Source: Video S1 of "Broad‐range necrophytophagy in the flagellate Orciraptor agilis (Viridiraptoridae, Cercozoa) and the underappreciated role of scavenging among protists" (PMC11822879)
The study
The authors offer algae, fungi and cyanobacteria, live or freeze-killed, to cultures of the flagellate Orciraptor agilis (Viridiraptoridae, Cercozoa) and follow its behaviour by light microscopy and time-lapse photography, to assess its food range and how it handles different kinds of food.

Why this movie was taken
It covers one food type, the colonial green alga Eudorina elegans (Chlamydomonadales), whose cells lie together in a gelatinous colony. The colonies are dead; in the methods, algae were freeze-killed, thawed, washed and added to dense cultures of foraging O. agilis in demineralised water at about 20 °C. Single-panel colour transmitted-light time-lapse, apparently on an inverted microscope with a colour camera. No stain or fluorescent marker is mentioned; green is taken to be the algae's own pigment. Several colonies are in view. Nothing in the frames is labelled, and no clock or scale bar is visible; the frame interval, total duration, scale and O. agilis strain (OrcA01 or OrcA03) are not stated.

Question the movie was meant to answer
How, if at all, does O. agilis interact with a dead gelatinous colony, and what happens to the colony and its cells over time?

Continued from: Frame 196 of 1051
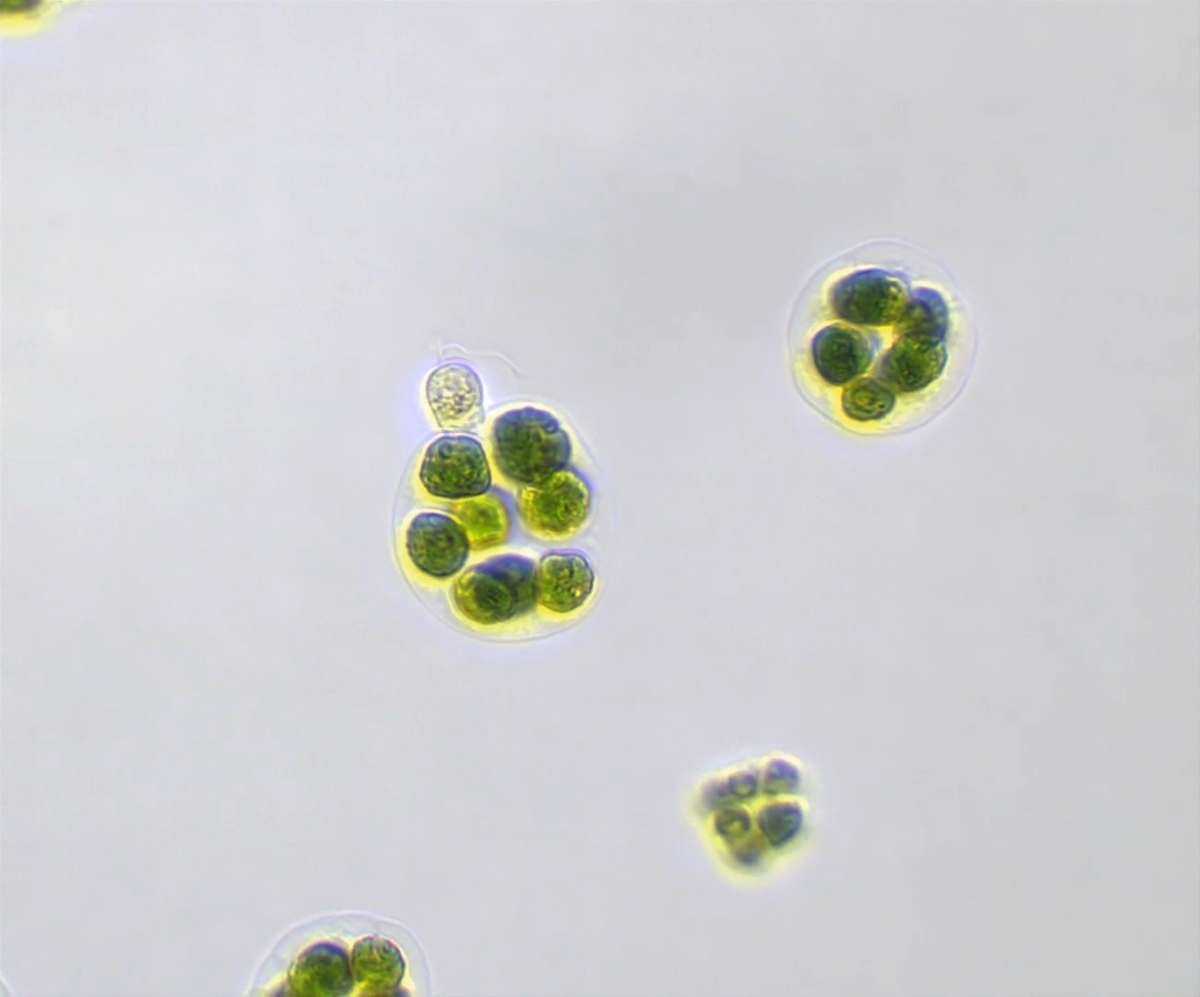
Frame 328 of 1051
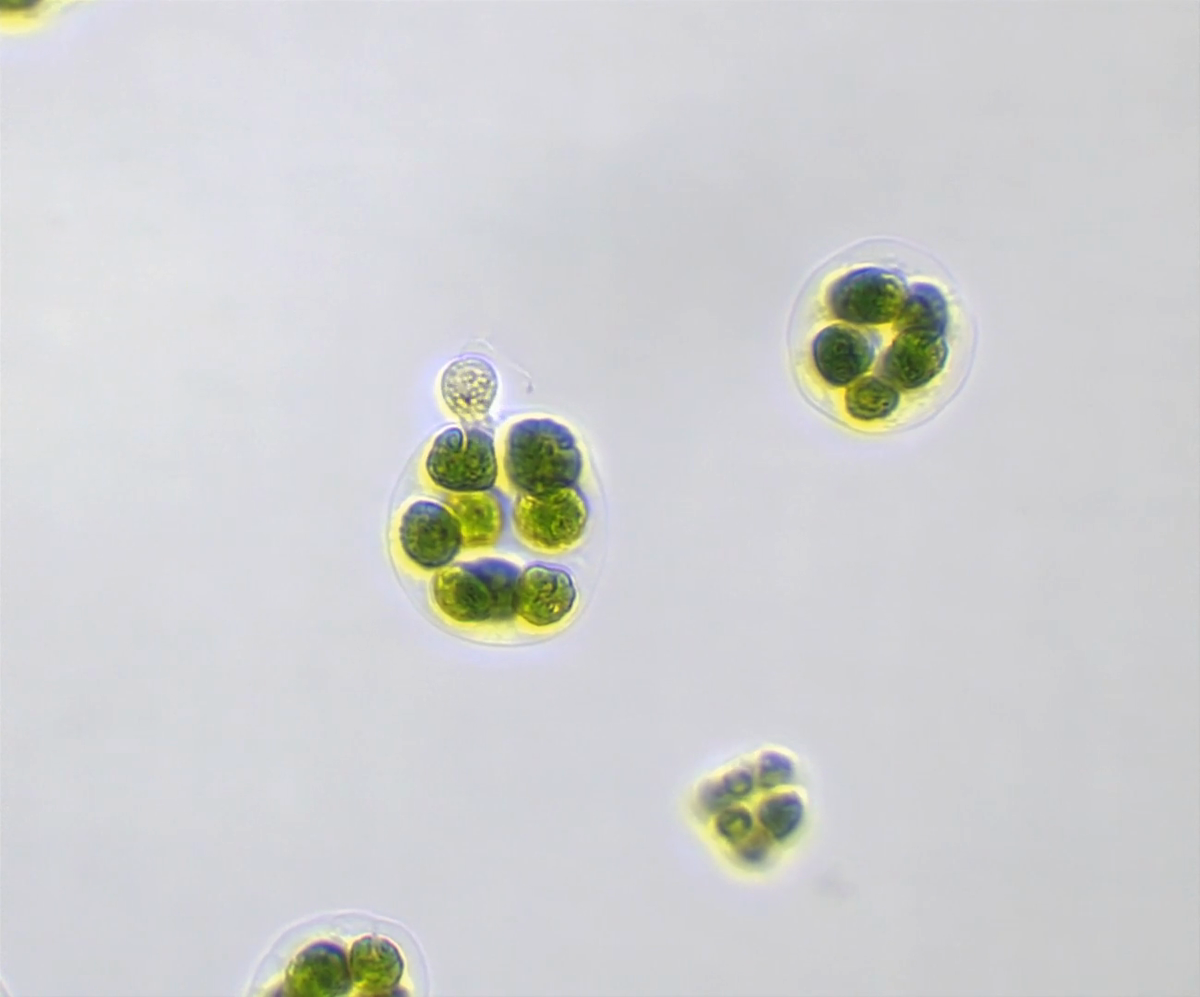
The presumed Orciraptor now reaches through the gel to the nearest alga. Its granule-free base first broadens into a clear foot, then narrows to a neck while the granular body rounds up outside the colony. Beneath it a narrow furrow opens in the algal surface and, within about ten frames, deepens into a clear, finger-like intrusion. It runs alongside a small round body that was already visible in the chloroplast, perhaps a pyrenoid, and so begins to set off a lobe of the alga. This late, quick step after the long attachment is best explained by a pseudopod, probably actin-driven, pushing in through a local opening in the matrix. The still frames cannot show whether it has pierced the alga's surface or only indented it. A dead, bleached alga could not do this, so that alternative can be dropped.

In Orciraptor feeding on algae with cellulose walls, wall dissolution comes before such an invasion, and the cell body then stays outside while pseudopodia run through the hole [PMC9721047]. Here the long wait may reflect digestion of the gel, but no enzyme action is seen, and the rest of the matrix stays intact. The invaded alga keeps its pigment, its neighbours are unchanged, and no pigmented material has entered the flagellate: access has begun, but uptake has not yet been seen.

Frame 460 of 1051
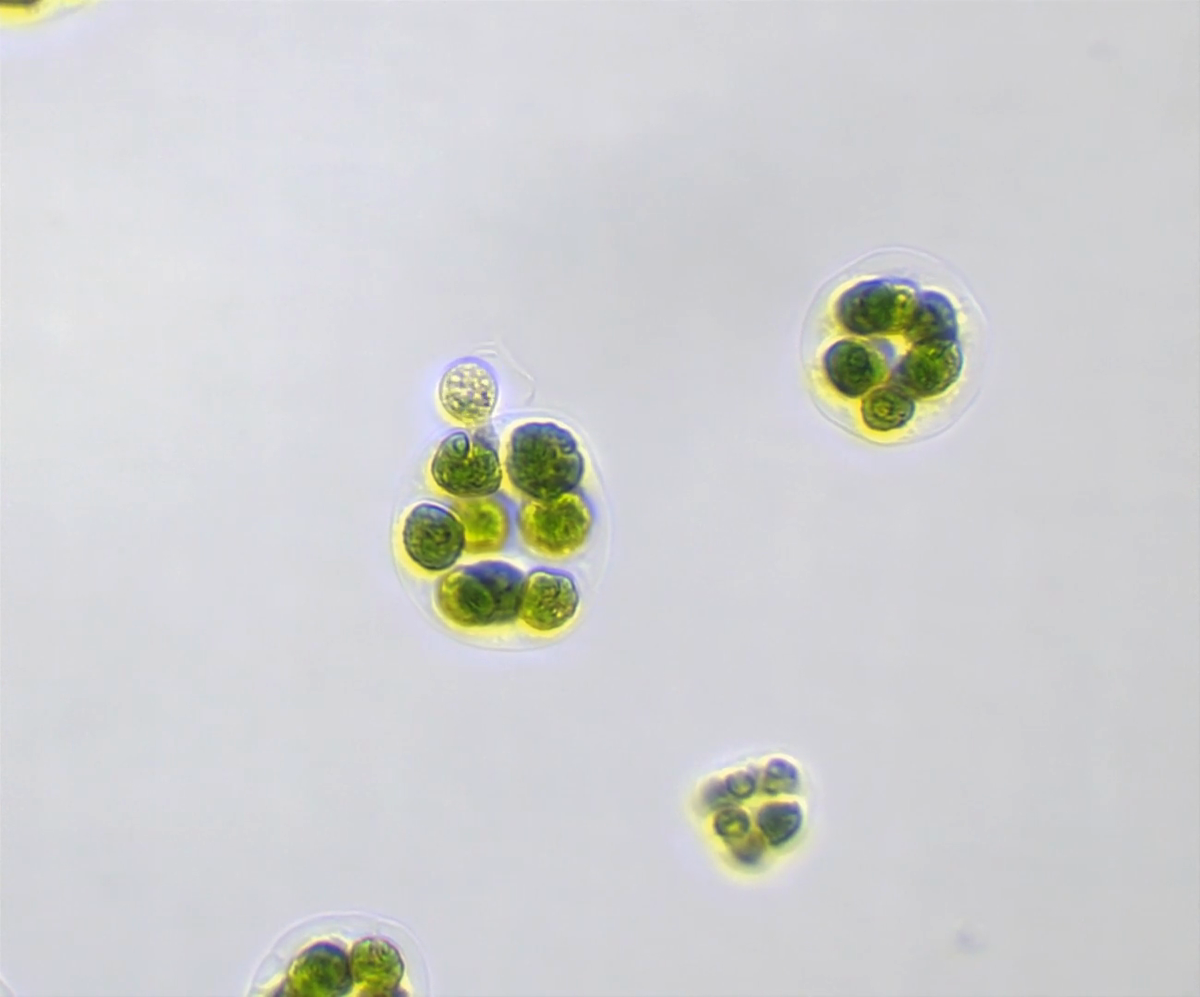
The flagellate keeps its pseudopod in the gel and has probably begun to take in small amounts of algal material. The furrow in the alga stays open and widens at its mouth, so the lobe carrying the small round body is set off more clearly; this round body was there before the pseudopod arrived and belongs to the alga. About halfway through, a faint, granular, greyish material gathers in the neck between the two cells and shifts from frame to frame. Toward the end the flagellate's interior, colourless until then, starts to absorb more light, while an untouched neighbouring alga does not change. Leaked cytoplasm or fine chloroplast debris, passed up by a probing, probably actin-driven pseudopod, would explain both. No single particle can be followed yet, and the amount must be small, because the invaded alga keeps roughly its size and pigment.

The body outside the colony stays rounded to slightly oval, with its granules still rearranging. The outer matrix has not collapsed and the other algae look unaltered, so the attack remains local: one flagellate, one alga. The two strands stay at the free end with only slow changes in curve, without clear beating. The neighbouring colony drifts and tilts a little, as a passive dead body would.

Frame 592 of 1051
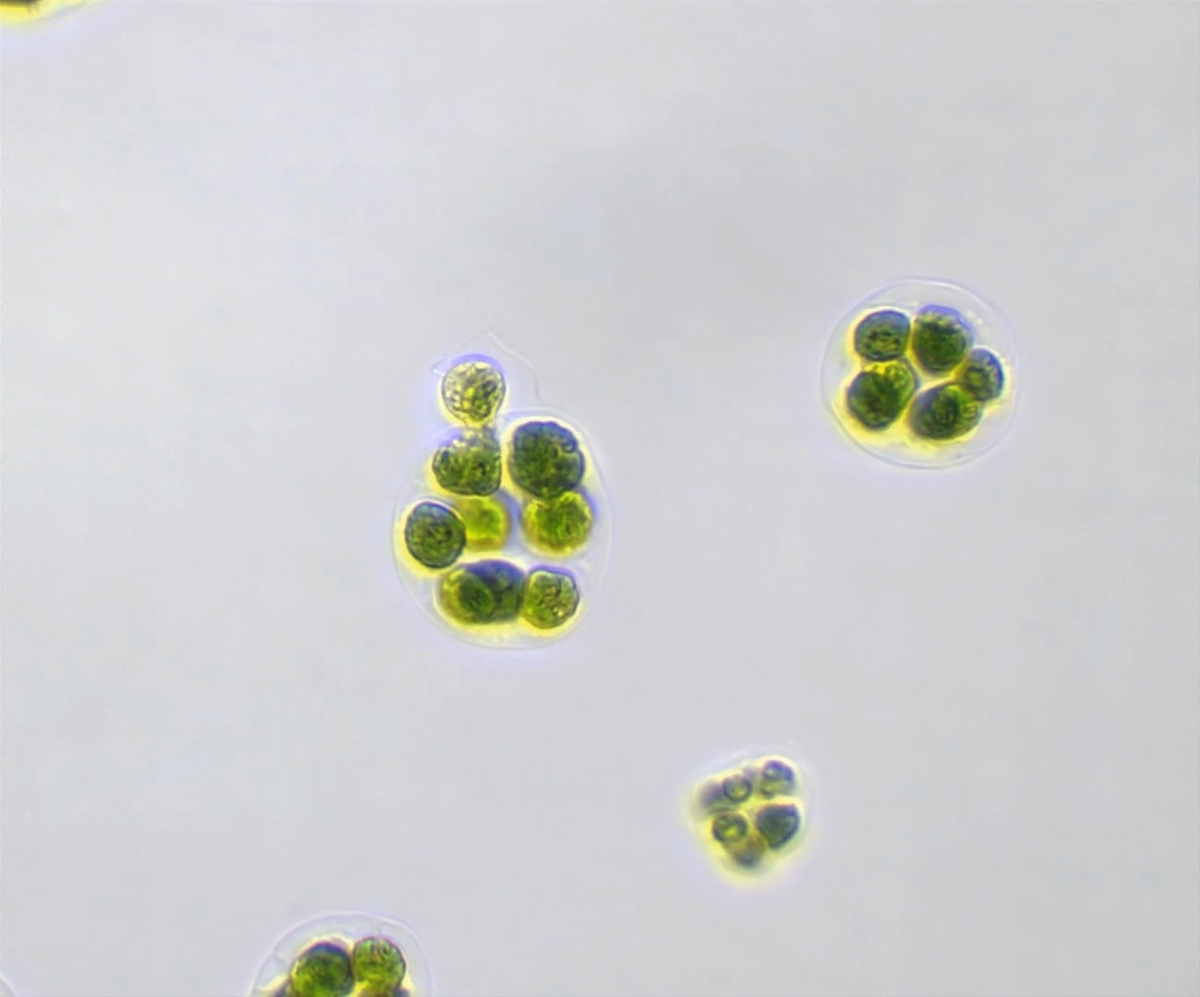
The flagellate takes a piece of the alga whole, the first transfer that can be followed from one cell to the other. The interval opens with small-scale uptake: granular material moves up the neck and pigmented specks appear in the base of the flagellate, which slowly becomes more pigmented. The alga then turns in place until its lobe with the small round body faces the neck. The pseudopod closes around this lobe, the furrow behind it deepens, and the lobe is pinched off, drawn up the neck and taken into the body within about 25 frames. The flagellate's pigment rises sharply at that moment. Pulling by an actin-rich pseudopod, followed by enclosure in a food vacuole, would explain this, though neither actin nor a vacuole membrane is visible.

Just after the loss, the rest of the chloroplast slumps and its top becomes ragged and pale. Most of the alga's pigment remains, its neighbours are unchanged and the outer matrix keeps its shape, so the damage is local. The short strand now lies curled on the opposite side of the body from the long one; this independent movement supports two flagella. The neighbouring colony turns and drifts without losing cells, probably passively.

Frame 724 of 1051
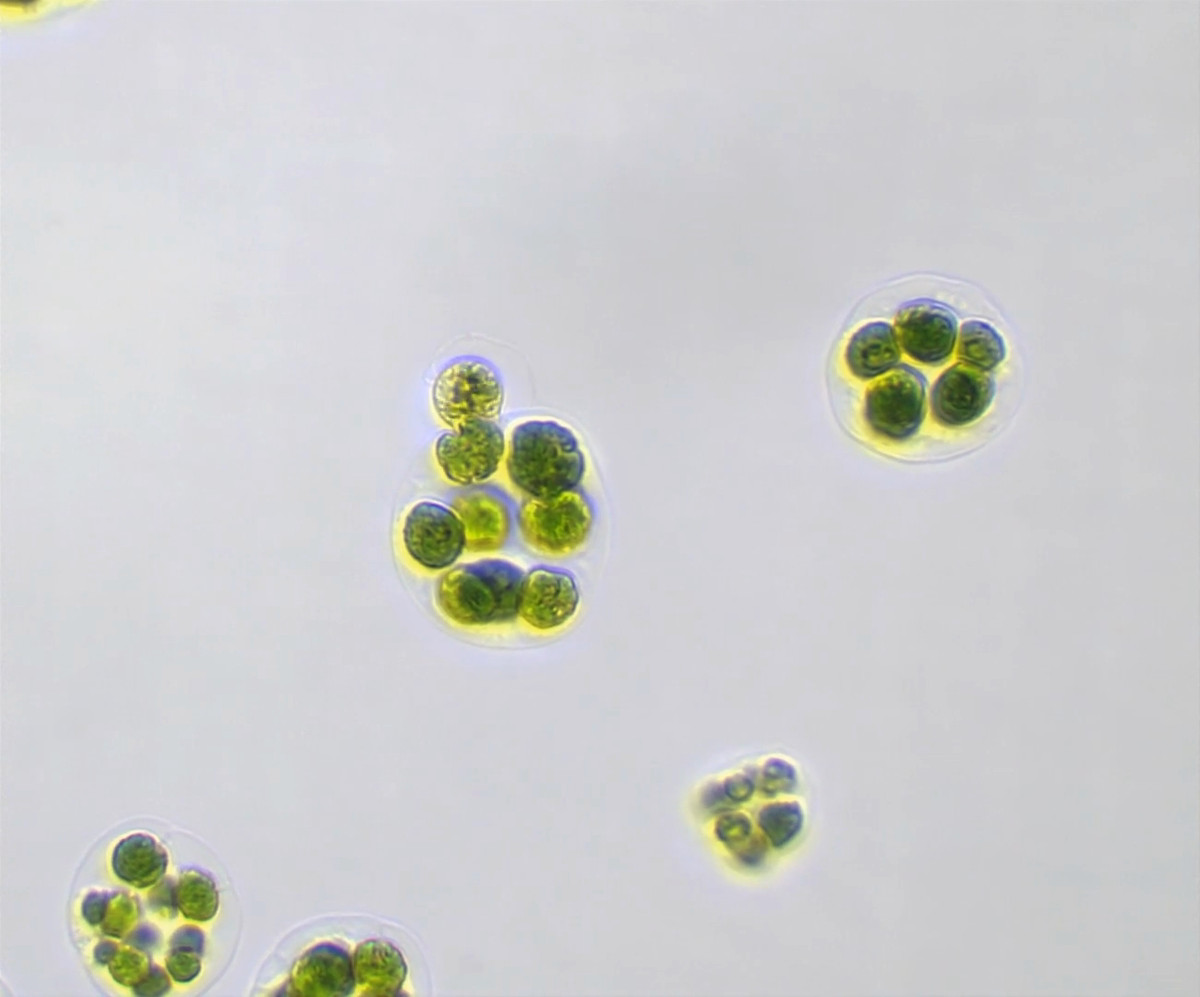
The flagellate feeds in repeated pulls and finally drags the alga itself toward its body. Early in the interval a second dark strand of algal material is drawn along the neck and enters the flagellate. The alga's ragged, flat top then fills out to a rounder outline with cracks in its chloroplast, and around the middle of the interval another column of pigmented granules rises through the neck. Late and quickly, the top of the alga bulges toward the flagellate, the clear neck shortens until the two bodies meet, and a gap begins to open between the alga and the algae beneath. A contracting pseudopod, probably using actomyosin, would explain this, because the rest of the colony does not move. The gel around the alga must yield, perhaps softened by enzymes, though none is seen.

The flagellate is slightly larger, and dark, coarse pieces now gather inside it, probably in food vacuoles, while the alga looks a little smaller, paler and more granular. Most of the pigment remains in the alga, and the other algae are unaltered.

The short strand stays curled beside the body and the long one arches over it, without clear beating. An intact colony drifts in and turns, probably passively.

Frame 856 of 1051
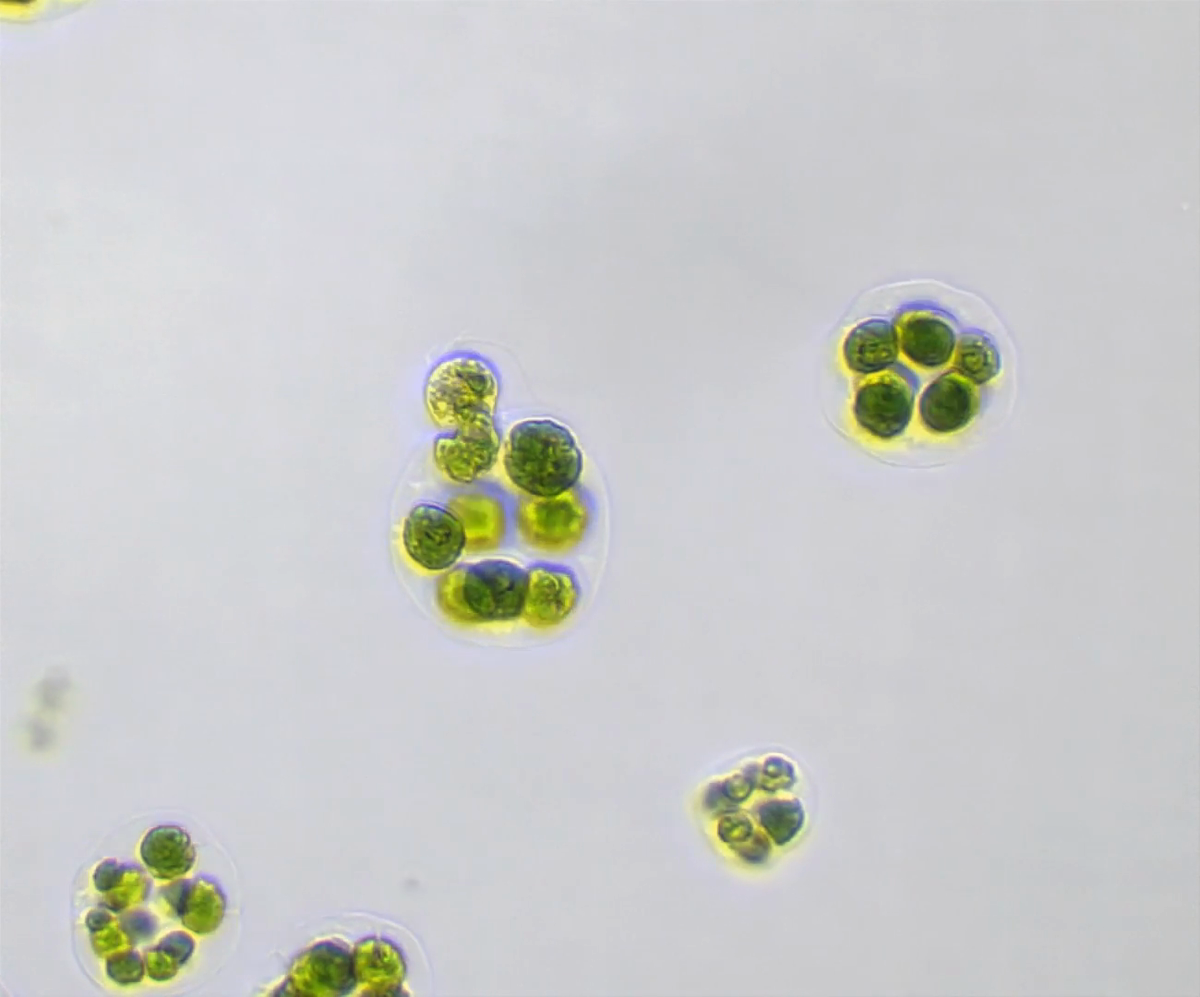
The flagellate draws the alga's contents into its own body in bulk. Within the first few frames the alga shifts upward by about a third of its diameter, the clear neck is gone, and a broad bridge of pigmented material joins the two bodies. The flagellate's pigment rises steeply at the same time. The bridge then persists for most of the interval as one continuous body with a deep notch on one side, while a large dark mass becomes distinct inside the flagellate on the side away from the alga. Material squeezed through a wide pseudopod into a food vacuole fits best, probably pulled by actomyosin. The slow middle stretch suggests that the large bite resists being detached or is taken in gradually. Late on, a change of focus makes the bridge and the notch look sharper, so that step is not a new event.

The colony's outer outline keeps its shape and the other algae remain pigmented, so feeding is still cell by cell. The short strand stays curled at the far side of the flagellate, and the long one arches over it with its end hanging down beside the colony edge, as a quiet flagellum could. A two-lobed, out-of-focus body drifts in slowly, and cannot be identified.

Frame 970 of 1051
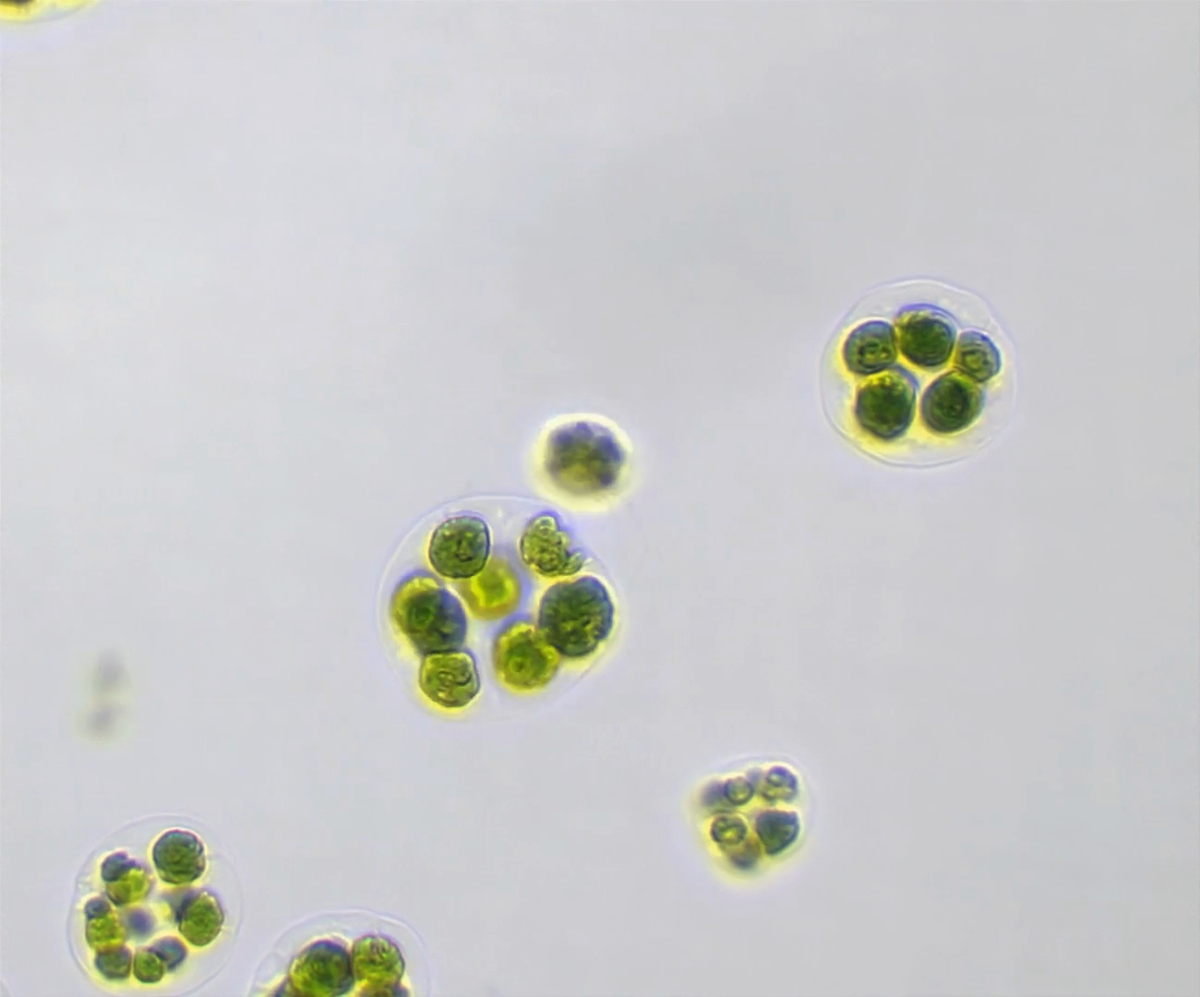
The flagellate finishes a bout of feeding, withdraws from the alga and then leaves its feeding position, with part of its food left behind. The pigment-filled bridge first thins and is cut off, and the flagellate springs back and rounds up, packed with separate pigmented fragments, probably in food vacuoles. The alga is left as a ragged cup, open toward the attacker: Orciraptor has drawn out pieces of the protoplast rather than sucking the cell empty.

Through a quiet stretch that follows, the flagellate stays at the breach on a short, clear stub, its long strand waving free of the colony edge, so this strand is very probably a flagellum. Then, between one view and the next, the flagellate jumps out of the focal plane while the cup-shaped alga stays sharp and in place. It has come off the breach and moved to another level, not merely gone out of focus. Only some frames later does the colony shift and turn through roughly 60 degrees, with the flagellate moving alongside it, so a hidden thread could remain. The neighbouring colonies hardly move, so the flagellate's own movement probably turned this one, rather than flow.

The other algae and most of the matrix remain intact, so the colony has lost only part of one cell.

